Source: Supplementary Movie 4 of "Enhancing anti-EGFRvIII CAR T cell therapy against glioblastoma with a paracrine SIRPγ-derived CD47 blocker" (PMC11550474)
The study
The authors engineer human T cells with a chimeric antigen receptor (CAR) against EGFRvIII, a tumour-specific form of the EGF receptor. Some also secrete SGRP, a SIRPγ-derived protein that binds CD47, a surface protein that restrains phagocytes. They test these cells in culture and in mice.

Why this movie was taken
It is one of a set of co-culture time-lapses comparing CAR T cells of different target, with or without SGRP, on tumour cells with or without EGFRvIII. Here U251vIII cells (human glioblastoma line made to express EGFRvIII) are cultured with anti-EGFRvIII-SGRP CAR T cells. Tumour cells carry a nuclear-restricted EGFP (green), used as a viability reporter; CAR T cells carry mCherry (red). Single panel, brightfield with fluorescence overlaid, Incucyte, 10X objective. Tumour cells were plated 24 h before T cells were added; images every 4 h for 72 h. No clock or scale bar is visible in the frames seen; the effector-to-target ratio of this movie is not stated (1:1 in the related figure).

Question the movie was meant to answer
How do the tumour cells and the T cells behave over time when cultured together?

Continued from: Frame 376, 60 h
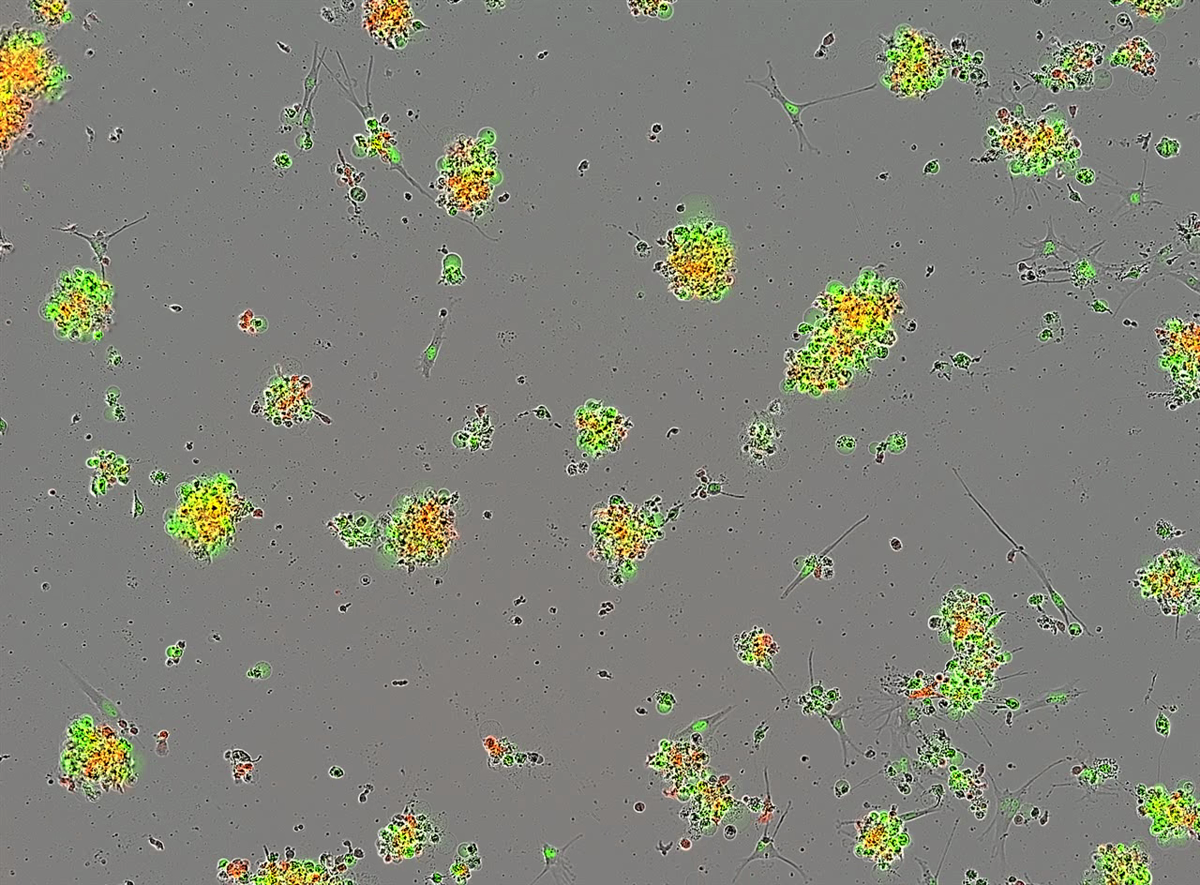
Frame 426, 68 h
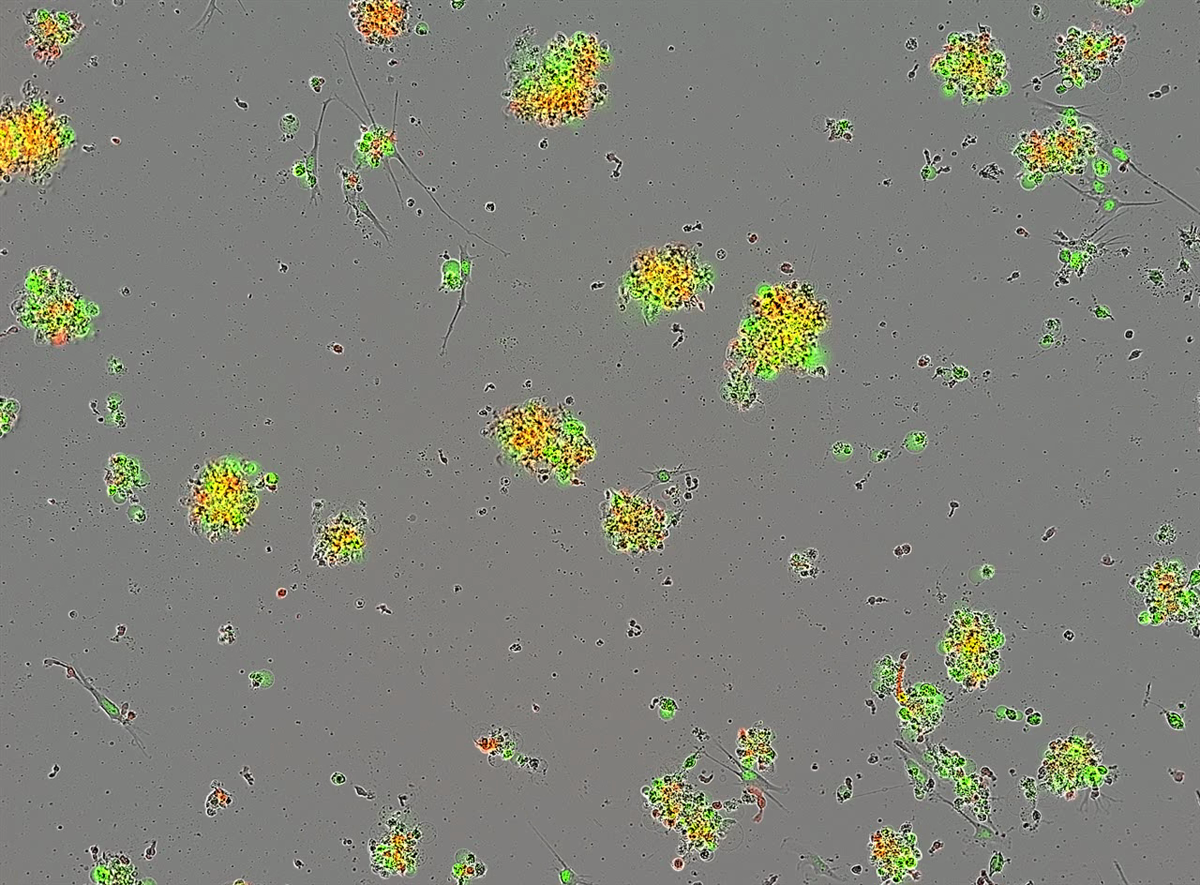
T cells have turned much of their delayed contact into tumour cell death, while loose aggregates keep colliding and sticking. Two drawn-out survivors touched by T cells at 60 h are replaced by rounded or blebbing bodies by 64 h. One of them stands where the isolated cell that re-spread at 52 h had stayed, so that cell died after at least 16 h of contact rather than being truly resistant. Damage may have had to accumulate, as serial sublethal hits do elsewhere (PMC8410835). The star-shaped cell near the upper clumps narrows by 64 h, and a small blebbing cluster probably replaces it by 68 h.

Not all remaining tumour cells are failing. Where the spindle cell rounded up at 60 h, two EGFP-positive bodies lie at 64 h, and by 68 h one spread spindle cell with nuclear EGFP. This favours mitosis, though recovery from injury or an arriving neighbour could look similar. Another spindle cell crawls up to a ballooned corpse whose bubble has kept its EGFP since 52 h, and a few spread cells persist at the upper right.

Near the centre, a T cell-rich mass, probably drifted from the lower left, meets an EGFP-rich clump at 64 h and joins it by 68 h. Their contents remain partly segregated, suggesting recent adhesion with little mixing. The lower-left aggregate leaves by 64 h, but its attached tumour neighbour stays behind, supporting weak anchorage.

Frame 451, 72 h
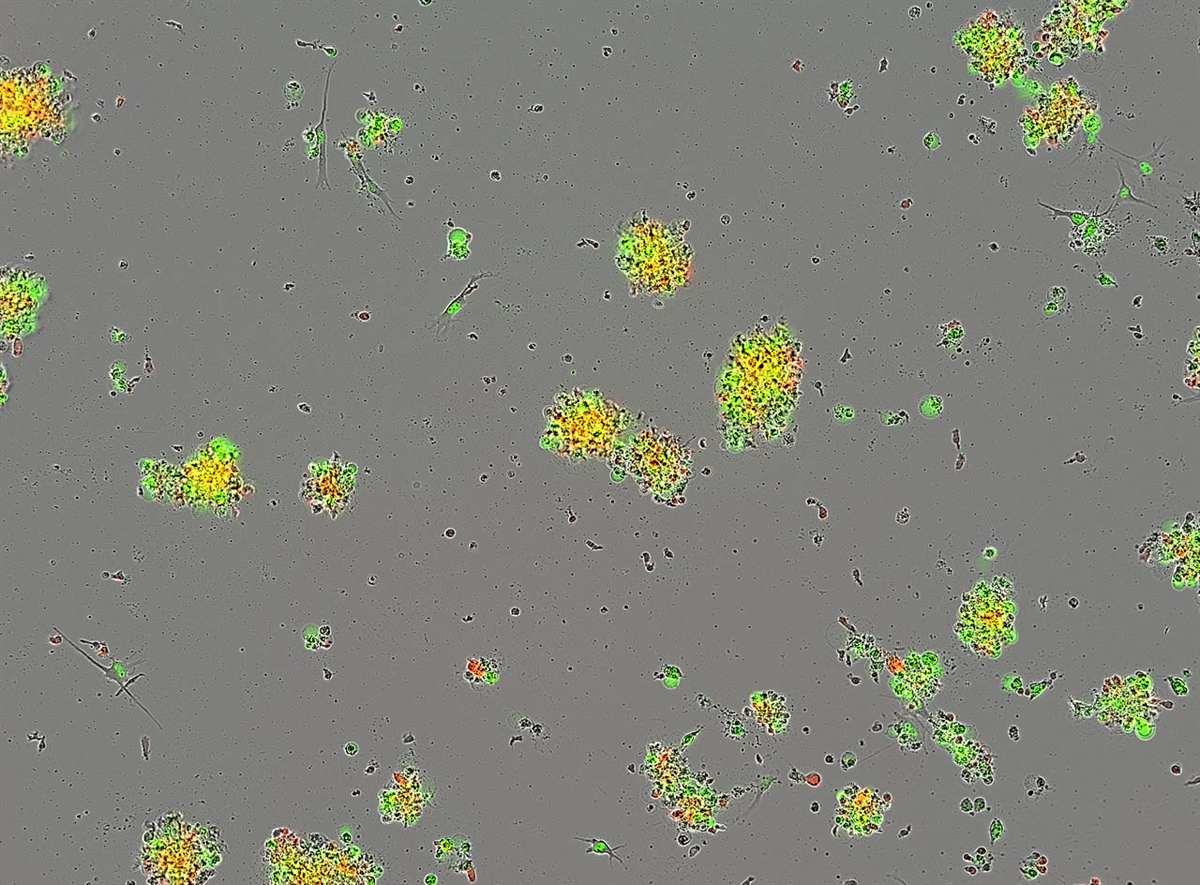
By 72 h the T cells have removed nearly all of the attached tumour population, but not quite all. At upper left, a small T cell-corpse clump was still anchored at 68 h by an attached tumour cell's very long processes; these are gone and a compact EGFP-positive clump remains, so its last adhesions failed within 4 h. Among the lower-right stragglers, drawn-out cells give way mostly to rounded, blebbing bodies.

Survivors remain active. The spindle cell separates from the ballooned corpse and spreads a lamella, keeping its EGFP-positive nucleus despite a probable T cell against it. Two spindle cells beside the upper-left clump, the lower-left spindle cell and a few upper-right cells also persist, which fits delayed or failed killing, or low EGFRvIII.

Near the centre, two T cell-rich masses come together where a spread tumour cell sat; that cell was killed, engulfed by the clump or hidden. The mass that looked segregated at 68 h is rounder and more evenly mixed, suggesting compaction, though rotation could look similar.

Companion cultures show what drives this clearance. U251vIII cells with anti-CD19-SGRP T cells, and U251 cells without EGFRvIII facing the same anti-EGFRvIII-SGRP T cells, grow to near confluence by 72 h, so killing depends on EGFRvIII recognition. Anti-EGFRvIII T cells without SGRP clear U251vIII about equally, so no SGRP effect is visible here.

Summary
Anti-EGFRvIII CAR T cells are built to bind EGFRvIII on U251vIII cells and kill by contact, probably through granzymes and perforin, though neither is visible here. At 0 h small round T cells lie scattered over a largely intact, EGFP-positive tumour sheet. By 4 h most have elongated against the tumour cells and the first extra blebbing tumour cells appear; by 12 h these foci have tripled, often with mCherry-positive T cells beside them, while other tumour cells still spread and divide. From 20 to 32 h the tumour cells shrink onto thin tails, detach and die faster than survivors can refill the gaps. Blebbing cells often keep EGFP, while EGFP in attached nuclei dims from the first hours. T cells and dying tumour cells gather into clumps, some with EGFP-filled balloons. Denser patches hold out until 36 to 48 h, then fail too. Afterwards the clumps drift, collide, fuse and sometimes separate, while stragglers die one by one. At 72 h only a few spread, EGFP-positive cells remain.

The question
The movie answers clearly how the two populations behave. The tumour sheet goes from largely intact (0 h) to patchy and full of dying cells (24 h), mostly aggregates (48 h), and a few attached survivors (72 h). T cells change from scattered round cells to crawling, contacting cells (4 to 24 h), then mostly join mixed aggregates (48 to 72 h), with their mCherry signal rising several-fold.

The companion cultures supply much of the cause. Anti-CD19-SGRP T cells on U251vIII, and anti-EGFRvIII-SGRP T cells on U251 without EGFRvIII, show no rise in mCherry, and the tumour cells grow to near confluence. Activation and killing therefore need EGFRvIII recognition. Anti-EGFRvIII T cells without SGRP clear U251vIII on about the same schedule, so SGRP adds nothing visible here, as expected if it acts mainly through phagocytes. Each comparison is one field. T cell division is unresolved, and EGFP inside clumps cannot be read as survival.

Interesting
First, contact often fails to kill promptly. One isolated tumour cell shrank, re-spread by 52 h and lived with T cells against it for at least 16 h before dying by 64 h. Another rounded up at 60 h beside T cells, probably in mitosis, and a spread spindle cell lay in its place by 68 h. Elsewhere tumour cells repair single T cell hits within about an hour and die when hits accumulate (PMC8410835); low EGFRvIII is another explanation. I am fairly confident of the delay, less of the cause, because of the 4 h gaps. Imaging every few minutes with a calcium or caspase reporter, then staining survivors for EGFRvIII, would test this.

Second, the EGFP reporter is not a simple count of the living. Attached nuclei dim by about a third in 24 h, which hardly happens with anti-CD19 T cells, while one ballooned corpse holds EGFP from 52 to 72 h. The dimming may reflect reduced synthesis or nuclear leakage. The balloons suggest swelling, by secondary necrosis or pyroptosis, but that one had not burst. A membrane-impermeant DNA dye, a second, constitutive reporter and gasdermin knockouts would separate these.

Third, aggregates with mCherry-rich cores fuse and drift. T cell adhesion through LFA-1 and ICAM-1, known to cluster activated T cells (PMC6143661), may build them, perhaps holding T cells away from stragglers. I am confident of the merging and speculative about the rest. LFA-1 blockade, dye-dilution assays and three-dimensional imaging would test adhesion, division and trapping.

